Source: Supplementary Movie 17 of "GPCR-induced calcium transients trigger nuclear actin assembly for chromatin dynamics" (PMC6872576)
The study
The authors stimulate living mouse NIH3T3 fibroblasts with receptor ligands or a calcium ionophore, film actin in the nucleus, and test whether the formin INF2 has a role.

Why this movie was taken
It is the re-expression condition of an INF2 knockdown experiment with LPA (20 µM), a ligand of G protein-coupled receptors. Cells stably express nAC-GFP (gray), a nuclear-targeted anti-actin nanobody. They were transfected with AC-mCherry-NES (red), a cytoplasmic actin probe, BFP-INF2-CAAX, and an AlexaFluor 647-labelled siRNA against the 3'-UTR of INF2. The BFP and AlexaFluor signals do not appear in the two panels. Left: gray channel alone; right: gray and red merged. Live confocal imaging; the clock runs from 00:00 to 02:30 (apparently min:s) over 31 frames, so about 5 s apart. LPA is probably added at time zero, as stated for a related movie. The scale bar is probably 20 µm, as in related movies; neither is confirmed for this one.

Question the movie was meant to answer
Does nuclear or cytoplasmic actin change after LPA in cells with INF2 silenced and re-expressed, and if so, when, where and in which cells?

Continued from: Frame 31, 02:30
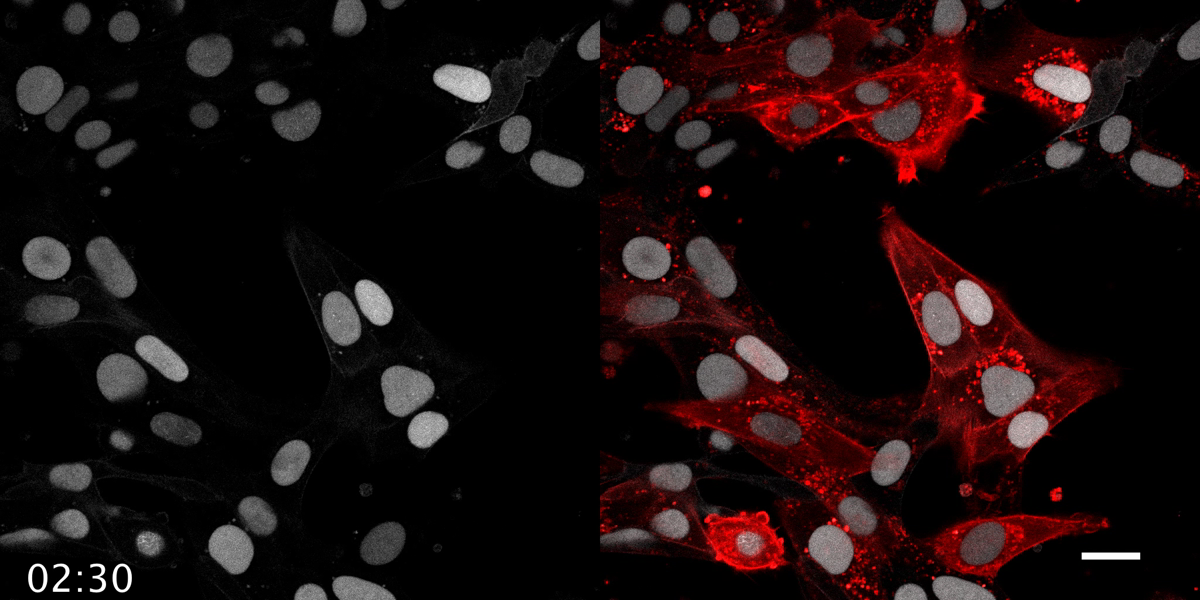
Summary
These fibroblasts answer stimulation by moving actin between cortex, cytoplasm and nucleus within seconds. In the presumed pathway, LPA raises calcium, which activates INF2 at the ER and nuclear envelope; neither step is visible. At 00:00 most nuclei held evenly spread nAC-GFP, and AC-mCherry-NES marked cortex and fibres. From 00:05 cytoplasmic haze rose as cortex and fibres dimmed, strongest at about 00:25 to 00:50. The two-lobed cell near the upper right margin, whose cytoplasm carries nAC-GFP, shows it most plainly: its cortex fades, its interior fills, and a rim forms around a dark compartment, probably its nucleus, from about 00:10, fading by 02:30. Meanwhile nAC-GFP gathered into grains, meshes or filaments in the spindle-cell nucleus (by 00:10), the small bottom-cell nucleus, the bean-shaped nucleus (strongest 00:50 to 01:20), the bright upper right nucleus (curved filaments beneath the envelope, 00:25 to 00:50) and, weakly, the oval left nucleus. The last two were nearly smooth by 01:30; the bean-shaped and spindle-cell nuclei recovered only partly, and the bottom cell's did not. Cortical actin in the AC-mCherry-NES cells was largely restored by 01:50. The bottom cell blebbed from about 00:40, and most of its smaller blebs shrank after 01:50.

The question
Yes for response, partly for rescue. Nuclear actin assembles in about five of 28 measurable nuclei: compare 00:00 with 00:15, 00:35 and 01:10, then 02:30 for partial reversal. Cytoplasmic actin redistributes in more cells, including the wedge-shaped pair, within 5 to 15 seconds and recovers from about 01:10; a clear rim forms only in the two-lobed cell. Slight defocus cannot account for this. The nuclear responders lie in AC-mCherry-NES-positive cytoplasm, weak around the oval one, but other positive cells keep smooth nuclei. The paper's companion LPA movies support rescue: control-siRNA cells assemble nuclear actin in a similar minority with similar timing, while silenced cells given BFP alone show no comparable network. However, the two-lobed cell has almost no AC-mCherry-NES and may use its own INF2. Without BFP and siRNA signals, this movie fits rescue but cannot assign it to individual cells.

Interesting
The wedge-shaped pair redistributes cytoplasmic actin without visible nuclear assembly: its fibre contrast falls by about a quarter and returns by 02:10. Nuclear assembly may need a higher calcium or INF2 threshold, INF2 at the inner nuclear membrane, or nuclear calcium. I am confident of the uncoupling, not its cause. Imaging nuclear and cytoplasmic calcium with BFP-INF2, and buffering calcium in the nucleus only, would test this.

The small bottom cell combines blebbing with the longest-lasting nuclear specks. Its blebs start while its cytoplasm is fullest of redistributed actin, so a weakened cortex could let them form; prolonged signalling could drive both, contractility could sustain nuclear actin, or the cell may be stressed. The coincidence is clear but comes from one cell. Inhibiting ROCK or myosin while following nuclear actin and calcium in many cells would separate these.

The upper cells' lower protrusion loses its fibrous look by 00:15 and is spiky from 01:10. Its actin may be released and then rebuilt into bundles, or the margin may be retracting and leaving fibres. I am fairly sure of the shape change, unsure of the mechanism. Faster imaging with a membrane marker and Arp2/3 or formin inhibitors could distinguish them.

